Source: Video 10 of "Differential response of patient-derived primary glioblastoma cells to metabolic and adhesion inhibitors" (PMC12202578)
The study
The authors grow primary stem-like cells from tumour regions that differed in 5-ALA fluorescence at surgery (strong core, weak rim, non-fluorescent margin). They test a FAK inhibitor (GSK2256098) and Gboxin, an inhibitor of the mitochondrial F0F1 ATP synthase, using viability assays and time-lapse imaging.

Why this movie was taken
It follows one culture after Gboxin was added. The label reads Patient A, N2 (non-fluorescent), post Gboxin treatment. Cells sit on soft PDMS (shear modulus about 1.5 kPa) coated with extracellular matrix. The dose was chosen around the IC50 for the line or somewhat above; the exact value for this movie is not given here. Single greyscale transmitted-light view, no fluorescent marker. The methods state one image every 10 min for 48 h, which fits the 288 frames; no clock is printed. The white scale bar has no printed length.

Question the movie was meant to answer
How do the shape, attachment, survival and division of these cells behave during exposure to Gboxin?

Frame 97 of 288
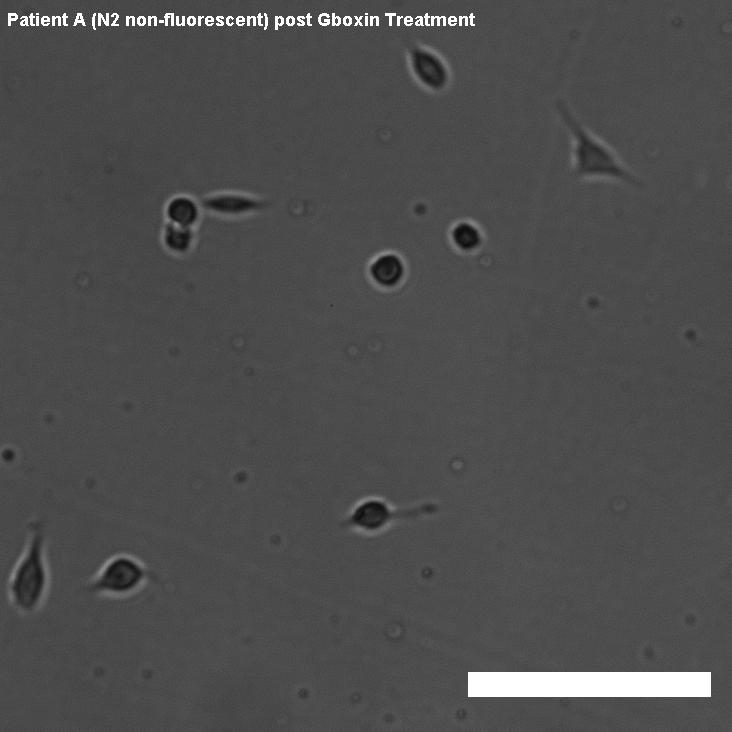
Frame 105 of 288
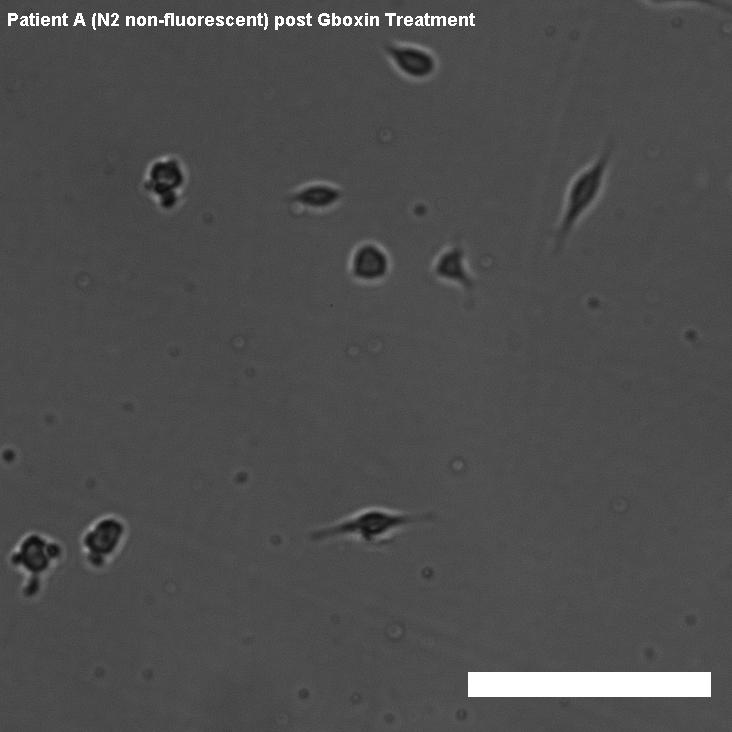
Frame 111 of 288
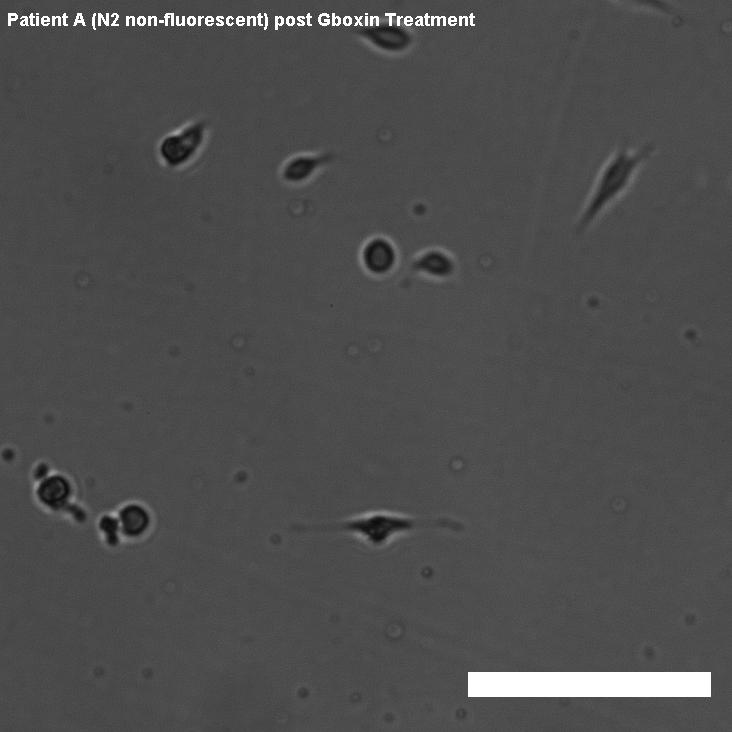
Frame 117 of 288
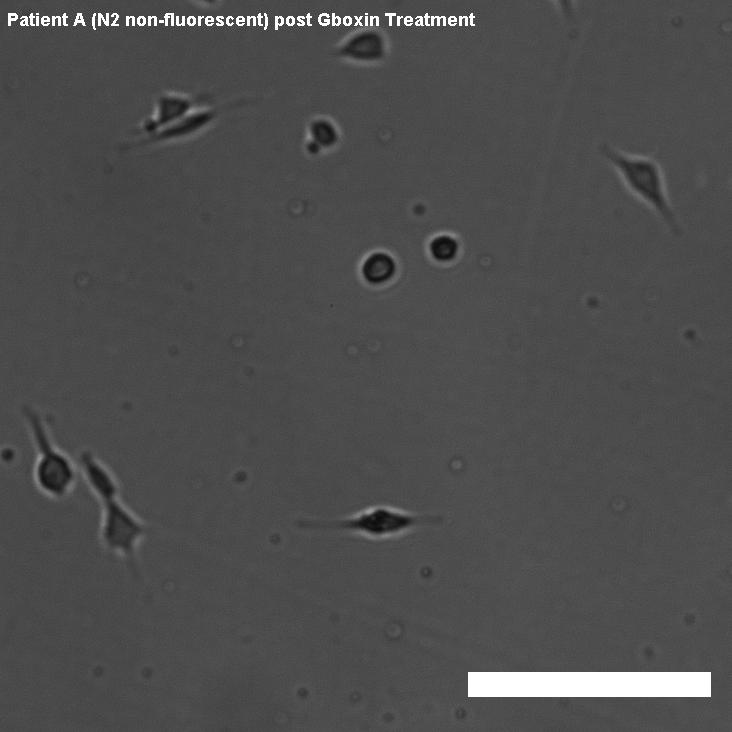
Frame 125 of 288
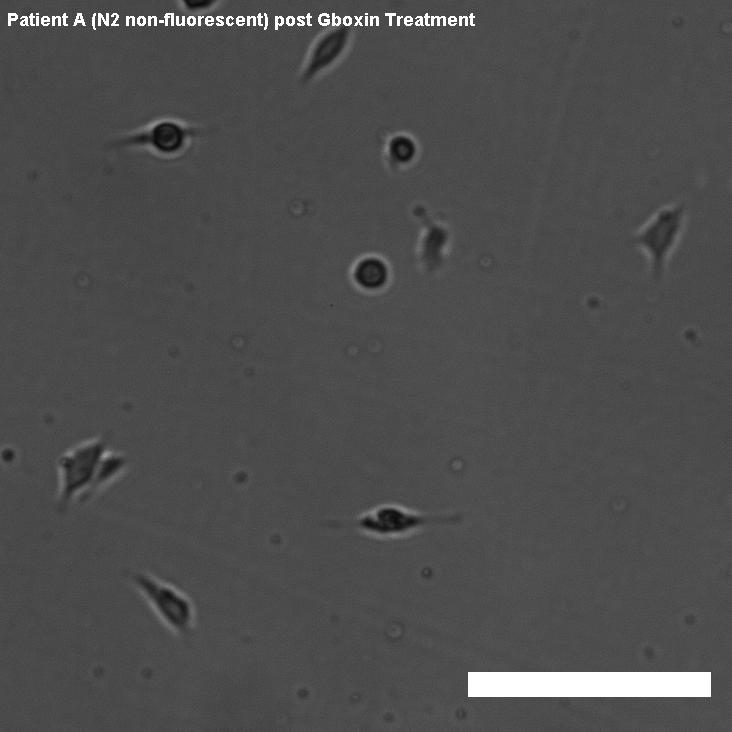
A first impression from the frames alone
In both pairs born during Gboxin exposure that can be followed, one sister dies and the other seems to survive to the end. Frames: one upper-left daughter becomes the cell that ends as a shrunken core by about 42 h. Following the contact sheets, its sister moves to the left edge and is probably the round, budding but active cell there at 48 h. In the unequal pair, the small member is dead by about 27 h, while its likely sister is the lowest cell, still a migrating spindle at 48 h. The summary treats only the small cell and does not say that its sister outlives it by at least 21 h. Sisters share birth time, dose, gel and most history, so the split points to something partitioned at division or to chance after it. Inference: unequal mitochondria, ATP reserve or adhesion state could decide survival; a general drug threshold would tend to make sisters agree. There are only two pairs, with ambiguity at the cell contact and at the left edge.

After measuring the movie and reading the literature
Sister cells sometimes split between death and survival
In two cultures of brain-tumour cells given an ATP-synthase inhibitor, 2 of 5 pairs of sister cells had one dead and one living member when filming stopped, a mixture that chance alone would readily give.

These are brain-tumour cells from a non-fluorescent margin, filmed for 48 h in Gboxin at a dose around or above that which halves viability. The first reader saw two divisions, each followed by death of one daughter and survival of the other, and suggested that something handed out unequally at division decides who lives. That cause cannot be tested here: nothing in the film reports mitochondria, ATP or adhesion.

The two splits are seen. The upper-left mother cleaves at frame 96; one daughter breaks up from about 255 and is still by about 273-276. The other keeps at least partly in view along the left edge and is round, blebbing and mobile at 288. It is thus watched for only 2-5 h beyond its sister's death. The lower-left mother cleaves unequally at 112-113. The small daughter touches a neighbour, but its size agrees before and after; it rounds at 142 and is in pieces by 157. Its larger sister is a spindle at the end, about 22 h later.

These are not the only pairs. A third mother cleaves at 28-30. Its smaller daughter lives to the end; the larger leaves the field at 50 and probably returns at 73, also to survive. Here the smaller sister did not die, which counts against a simple size rule.

The sister culture N1, also in Gboxin, adds two pairs, and all four cells die: one pair within 30 min and still in contact, the other about 19 h apart. The total is 2 of 5 pairs split. The other four movies add no post-drug pair.

By the end of the main movie 6 of 11 followable cells are dead. With fates dealt at random, one given pair would split 55% of the time and two given pairs would both split 30% of the time. No special cause is needed. Under cisplatin, sisters share fate about 80% of the time against 53% by chance, and under TRAIL most do. Split pairs are thus a known minority; 2 of 5 is slightly many, but five pairs cannot show a difference.

The paper counts divisions and overall loss (about 62% by 42 h) and follows no daughters; Figs 1-3 were opened, and Supplementary Fig. 2 was not available. Unequal therapy resistance between glioblastoma sisters is in print for another mechanism. I take this as a sound but ordinary observation: a small new case of sister discordance under fractional killing.

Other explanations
1. Unequal partition at division decides survival: 15%. For: the lower-left division is unequal (448 vs 746 px) and the small daughter dies, 1 of 1 clearly unequal pair with that outcome. Against: in the third pair the smaller daughter (488 vs 634 px, partly a matter of shape) lives about 43 h; in the upper-left pair the victim is 763 and the survivor 619 px at 130, though later the order reverses (791 vs 947 at 140), because spreading changes area. Mitochondria and ATP were not imaged.
2. Later local history: 7%. For: the small daughter touches a blebbing neighbour at 119-129 that itself fragments at about 173-180. Against: it moves as a spindle until 141; the third-pair daughter carries fragments of a dead neighbour from about 206 and survives.
3. Tracking error: 3%. Against: frame-by-frame continuity and size match. Remaining weak points: contact at 119-124, overlap at 111-128.
4. Sisters usually share fate and these are the minority exceptions: compatible with explanation 1 of the report and not separable from it with 5 pairs. N1 pair 2, dying 30 min apart, fits, but its daughters stayed in contact and may never have separated fully.

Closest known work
Nearest: PMC6299096 (opened): colon cancer cells and cisplatin; sisters share fate about 80% of the time vs 53% expected, so about 20% are split; death times correlate about 0.64. Same: sister fates under drug, with split pairs. Left as new here: only the drug (Gboxin) and the cell (glioblastoma margin), in 5 pairs.
PMC5785974 (opened): HeLa and TRAIL; most sisters share fate and death time; cells with more mitochondria are more prone to die, opposite in direction to the proposed idea.
PMC7934841 (opened): asymmetric division of glioblastoma stem cells yields a more resistant daughter through EGFR/p75NTR. Same: unequal resistance between sisters in this tumour. Differs: mechanism and drug.
PMC6303304 (opened): vincristine, leukaemia cells; sister death times correlated.
PMC12322191 (opened): C. elegans; the daughter with fewer mitochondria dies, by programme.
PMC13066480 (opened): S-Gboxin in glioblastoma; no match for sister, daughter, division or time-lapse.
PMC12706016 (abstract only): unequal mitochondria and neuronal fate in chick.

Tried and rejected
Left-edge cell as incomer: rejected, frame by frame 189-288. Small lower-left cell as a fragment of its neighbour: rejected by size match before and after contact. Passing spindle as upper-left 'sister': rejected. 'The smaller sister always dies': rejected by the third pair. 'Three of five pairs diverge by 19 h or more', in my first draft: withdrawn, since the upper-left pair is observed for only 2-5 h after the death; 2 of 5 stands. A local-contrast segmentation merged halos and was not used for area. Whole-frame phase correlation was not usable for drift; fixed debris stays within about a pixel, for example near (240,477).

